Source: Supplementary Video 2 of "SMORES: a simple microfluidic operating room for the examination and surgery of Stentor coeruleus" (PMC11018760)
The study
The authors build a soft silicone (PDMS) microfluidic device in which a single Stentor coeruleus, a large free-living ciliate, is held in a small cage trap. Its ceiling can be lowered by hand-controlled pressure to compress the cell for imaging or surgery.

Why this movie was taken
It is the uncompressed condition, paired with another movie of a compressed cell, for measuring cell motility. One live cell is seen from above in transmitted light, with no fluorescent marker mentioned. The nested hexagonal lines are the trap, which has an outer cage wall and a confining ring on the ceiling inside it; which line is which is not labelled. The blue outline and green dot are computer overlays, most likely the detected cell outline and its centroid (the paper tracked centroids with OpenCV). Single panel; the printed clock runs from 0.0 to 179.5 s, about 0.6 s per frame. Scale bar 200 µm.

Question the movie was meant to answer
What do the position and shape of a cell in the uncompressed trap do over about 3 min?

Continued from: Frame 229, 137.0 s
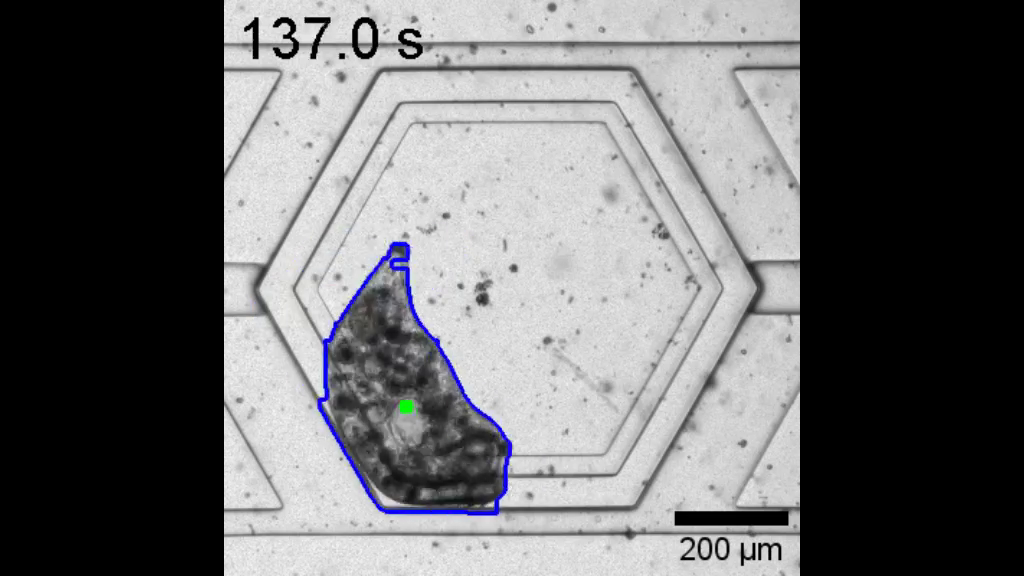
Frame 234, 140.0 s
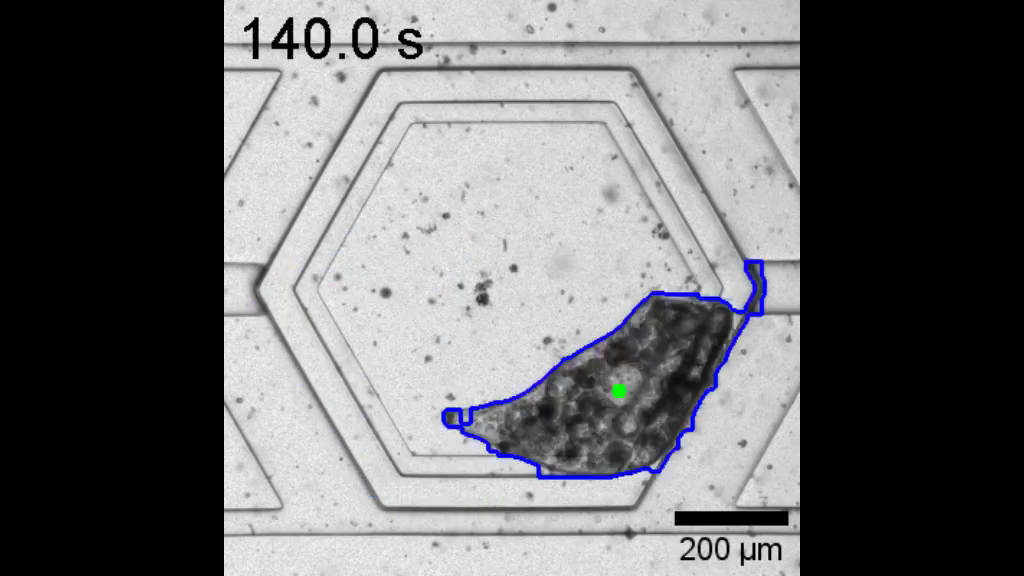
The Stentor is now swimming forward at speed, cutting across a corner of the cage. Its broad oral end leads and its tapered tail trails. Its centre accelerates from about 70 to 100 µm/s by 138 s, then moves at roughly 150 µm/s or more until 140 s, covering about 375 µm in all. Up to 138.5 s its flank still slides along the lower wall; by 139 s the body is straightening and lifting away, and it speeds up. Less wall drag, and less thrust spent on bending, could explain the gain, but a stronger ciliary beat is equally possible because no beating is resolved.

The cell lengthens from about 500 to 550 µm as it unbends. By 140 s its front has met the next wall and spread to roughly 310 µm across, with dark bands, probably oral structures and packed cytoplasm, lying parallel to the wall. The soft front appears to flatten under forward thrust. There is no sign of reversal or full contraction yet, and the pale compartment persists.

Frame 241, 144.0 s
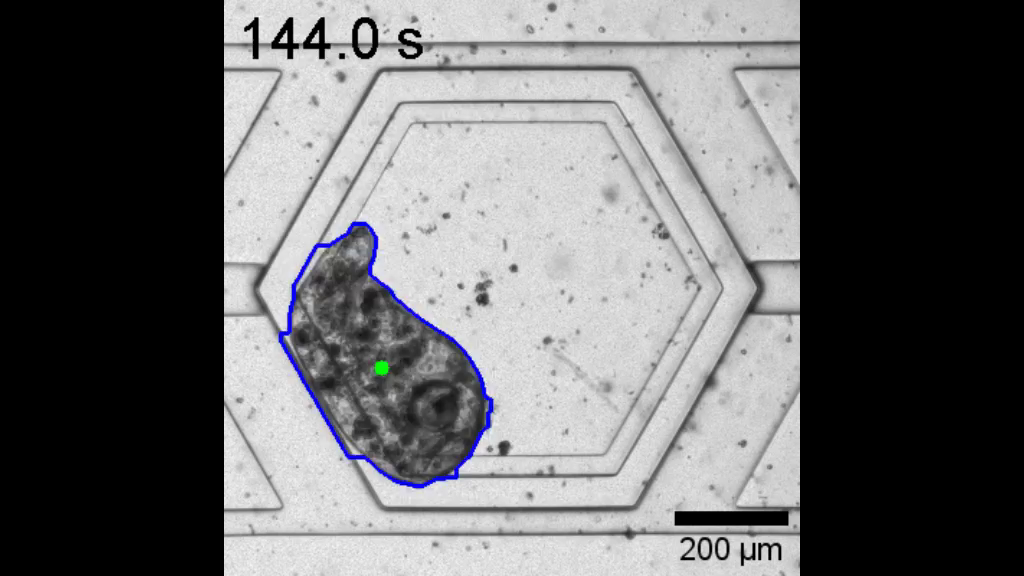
The Stentor goes through another bump-and-reverse cycle, this one fast. Until 141 s its oral end slides along the wall into the side corner, the centre slowing from about 140 to 105 µm/s. By 141.5 s the centre is nearly stalled (about 25 µm/s) while the front bends around the corner. By 143 s the cell has retreated tail-first about 340 µm, at least 230 µm/s on average, and it keeps over 200 µm/s to 144 s. The coiled oral band trails throughout, confirming backward swimming. Wall contact may have opened mechanosensitive channels and raised calcium, reversing the body cilia, though neither is seen.

The oral structures changed from long bands along the wall to a round coil facing the viewer, so the cell probably also rolled about its long axis.

The tail folds at each wall and leads the soft body around the lower side corner. The cell stays around 475 to 550 µm long, so this strong retreat needs no full myoneme contraction.

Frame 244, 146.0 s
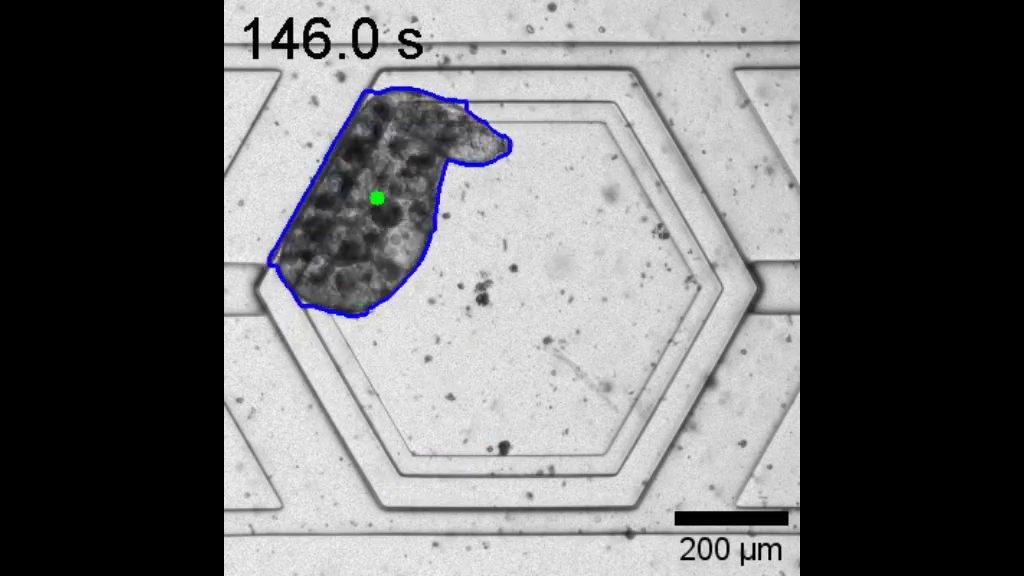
The Stentor continues its backward swim around the side corner, so the reversal begun near 141.5 s has now lasted about 4.5 s. The tapered tail still leads, bending into the next wall by 145 s and then turning inward past the upper corner. The broad end follows, with its flank flattened along the cage. The centre covers about 320 µm in 2 s, near 160 µm/s compared with over 200 µm/s before. Drag and the work of bending a soft body around corners could explain the slowing, as could weakening of the reversed ciliary beat.

By 146 s the body is folded almost at a right angle. Its straight-line span from tail tip to oral end falls from about 475 to 410 µm, but its length along the bend does not shorten clearly, which argues against strong myoneme contraction.

The oral coil blurs and is no longer distinct by 146 s, while the pale vacuolar region stays on the inward flank. Tilting or a small roll is therefore likelier than a half turn. Small round compartments within that region suggest a vacuole cluster, so identifying it as a single contractile vacuole is less secure.

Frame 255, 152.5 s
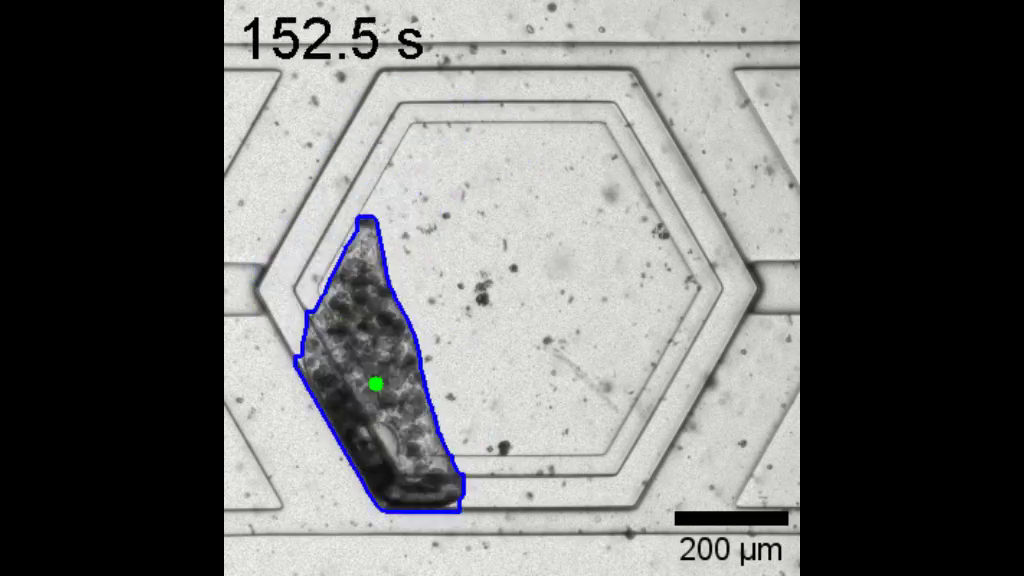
The Stentor ends its roughly 5 s reversal and resumes forward wall-following, retracing the route it had just backed along. Its centre is nearly stationary at 146 to 147 s (about 20 µm/s) while the tail straightens and the two ends move apart, restoring a length of about 530 µm. The broad end then leads, with the tail trailing, and speed climbs from about 40 to 90 µm/s. This gradual pick-up fits body cilia returning to their normal power stroke, perhaps as calcium falls, though neither is seen.

The front bends around the side corner without stalling and by 152.5 s has entered the lower one, so wall contact does not always trigger a retreat. The flank becomes a dark band over the gutter as the cell moves forward, probably from cytoplasm and oral structures packing into it.

A single smooth-edged clear compartment now stands out near the front, making a contractile vacuole likelier again than at 146 s. It looks narrower by 152.5 s, but tilt or squeezing could explain that as well as discharge.

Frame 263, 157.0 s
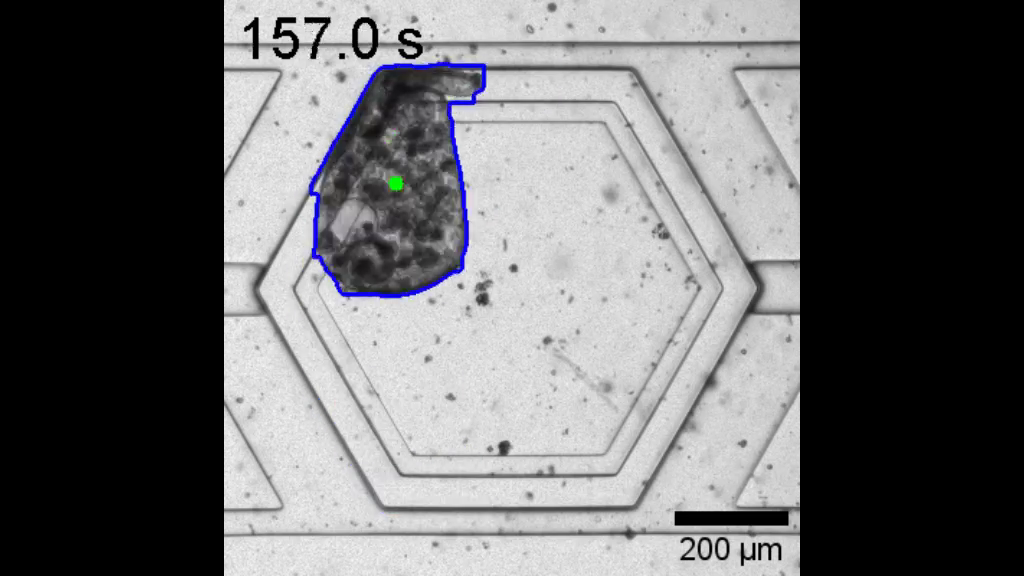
The Stentor reverses again: its forward creep around the lower corner gives way to a tail-first retreat. Until 154 s the oral end slides along the lower wall at about 50 to 70 µm/s. Then the centre backs up about 420 µm in 3 s, near 140 to 150 µm/s. The front had already passed the corner and still had open wall ahead, so the trigger need not be a head-on bump; spontaneous ciliary reversal is equally possible, and no beating is resolved.

As the retreat starts, the tail tip moves farther than the centre and the cell lengthens from about 545 to 600 µm, which argues against full contraction at onset. By 157 s the tail is bent around the upper corner and the body bunches behind it. The oral bands again become a coil facing the viewer, suggesting roll or tilt.

Freed from the gutter, the clear compartment is round and about 80 µm across at 155 to 155.5 s, so its narrowing at 152.5 s was probably squeezing or tilt, not discharge.

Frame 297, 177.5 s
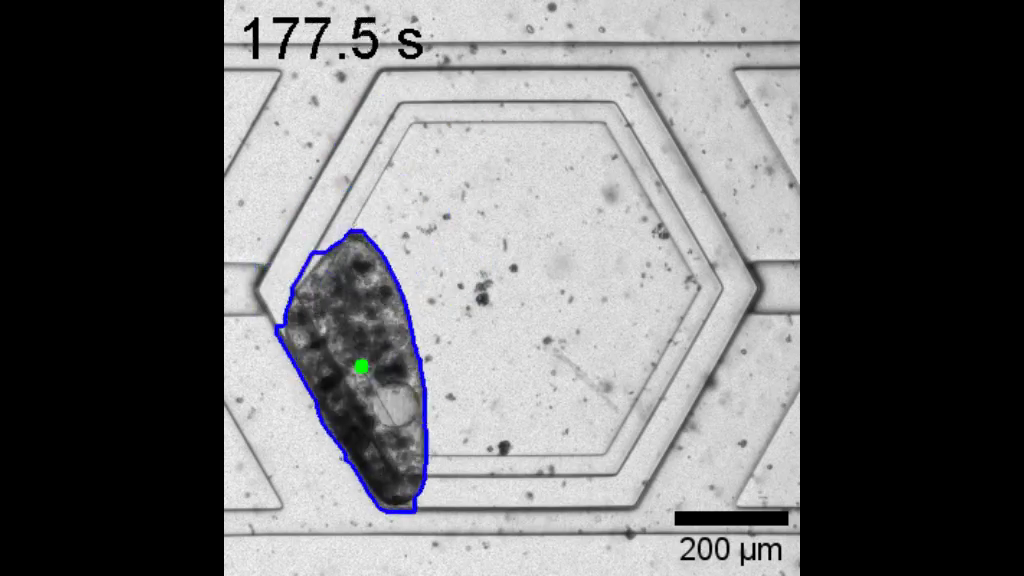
The Stentor ends its retreat and completes another forward, bump and reverse cycle, then settles into forward wall-following. Until 161 s it still backs along the upper wall, tail leading, but averages only about 45 µm/s. By 164 s its oral coil has swung into the open centre; the cell bursts forward at up to about 200 µm/s to the side corner by 165.5 s, then stays nearly still there from 167 to 168.5 s, its oral end spread against the walls. It then recrosses about 460 µm in 2.5 s (near 190 µm/s, peaking around 270), with the coil trailing and the tail folding into the upper corner. Contact-triggered ciliary reversal fits, though no beating is resolved.

There the cell is only about 410 µm long and broad, so folding against the wall or partial contraction could explain the shortening. From 171.5 s its oral end leads again, into the opposite side corner by 173 s; after a near pause the cell creeps toward the lower corner, speeding up from about 30 to 110 µm/s and lengthening to about 510 µm.

The clear compartment is again about 77 µm across, so no net emptying is evident since 155.5 s. It is indistinct at 171 s but pale and large again at 171.5 s beside the oral coil, so rolling or overlying cytoplasm hid it more plausibly than a discharge and refill.

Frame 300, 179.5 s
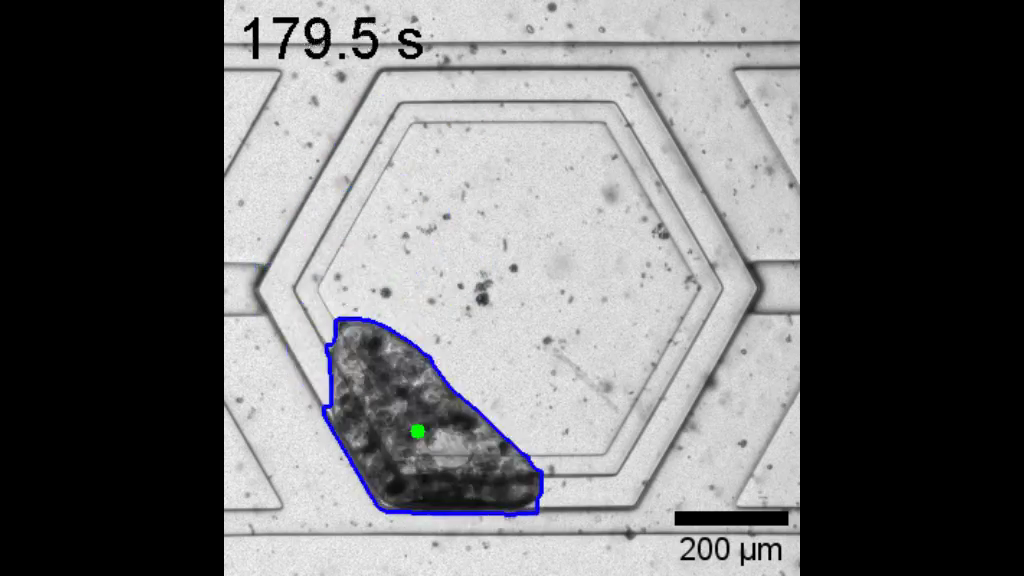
The Stentor ends the recording still wall-following forward, taking its oral end around the lower corner without backing off. The front spreads about 220 µm along the lower wall in 2 s, while the centre follows at about 75 µm/s overall, slowing to roughly 50 µm/s in the last half second as the body bends. Body cilia probably supply this thrust, though their beating is unresolved.

The cell's end-to-end length stays near 480 to 500 µm despite the bend, so no strong myoneme contraction is evident. Dark parallel bands, probably oral structures and packed cytoplasm, now line the wall at the front. The clear compartment persists near 80 µm across; its edge blurs in the turn, probably from tilt or overlying cytoplasm, so no discharge is evident.

Over the 3 min, this uncompressed cell keeps roaming the cage, alternating wall-following, pauses and fast crossings, with a shape set largely by walls and bending.

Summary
This single Stentor explores its cage by alternating slow forward wall-following with fast backward retreats and turns. Body cilia probably drive both: their normal stroke sends the oral end forward, and a reversed stroke, perhaps calcium-triggered as in other ciliates, sends the tail first. Neither beating nor calcium is visible. About 15 retreats fill roughly 30% of the 3 min. They average about 160 µm/s and peak near 350 µm/s (87 s), against about 60 µm/s for the rest, pauses included; the trailing oral coil confirms polarity in many, for example at 14–16, 65.5–68, 82–87.5, 128.5–130 and 141.5–146 s. Forward legs often run at 50–90 µm/s (27–38.5, 102–109, 147–152.5 s), although short forward bursts exceed 150 µm/s (78.5–80, 130–131.5, 138–140 s). In corners the cell may nearly stall, as at 8.5–13, 71–74 and 98–100 s, before its body pivots or backs out.

The flexible cortex lets the cell fold, flatten and lengthen again against the walls, spanning roughly 350–615 µm. Many shortenings coincide with jamming or bending and reverse within seconds, so folding explains them better than full myoneme contraction; partial contraction remains possible. At 179.5 s the cell is still moving forward around a corner.

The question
Without compression, the cell roams the whole cage for 3 min and changes shape continually, with no sustained decline in motility: mean speed per half minute varies between about 50 and 115 µm/s, lowest at 90–120 s. The frames at 0, 77, 109, 146 and 179.5 s place it at different walls and corners: tapered, compact, stretched along a wall, folded nearly at a right angle, then bent around a corner. Its centre moves at anything from almost zero to about 350 µm/s, with a median near 75 µm/s. In the companion movie of a compressed cell, the centre shifts at only about 2–3 µm/s, so compression goes with a roughly thirtyfold slower centre. The movie answers the descriptive question clearly for this cell. The wider question about confinement is answered only partly: there is one cell per condition and no depth information. The outline sometimes includes debris or wall edges, and straight-line length underestimates a bent body.

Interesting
1. This cell's fastest travel is backward: nearly all steps above 200 µm/s are tail-first. Either the reversed stroke gives more net thrust here, or forward swimming loses speed because the oral end spreads and drags along the walls. The retreats last about 1–7 s, similar to the 2–10 s short backward swims of Paramecium in a dead-ended capillary (PMC4052044). High confidence in the pattern, low in the cause. Test with high-speed imaging of cilia in open water and in cages.

2. Retreat may be uncoupled from full contraction. The cell backs up for several seconds while staying long (141.5–146 s) or even lengthening (154–157 s). Ciliary reversal may have a lower calcium threshold than myoneme shortening. Moderate confidence in the uncoupling, low in the mechanism. Test with a calcium reporter.

3. Contact does not dictate reversal. The front rounds corners without retreating (132–137, 147–152.5 s), yet reverses at 154 s with open wall ahead. The decision may be probabilistic, or depend on contact angle or recent history. Moderate confidence in the pattern. Test with many cells, cages without corners, and controlled touches.

4. A clear compartment about 80 µm across persists near the oral end from 155 to 179.5 s, hidden only briefly near 171 s. It may be a contractile vacuole with a slow cycle; the small round compartments at 146 s leave a vacuole cluster possible. Low confidence. Test with continuous recording under altered osmolarity and a vacuole-membrane marker.

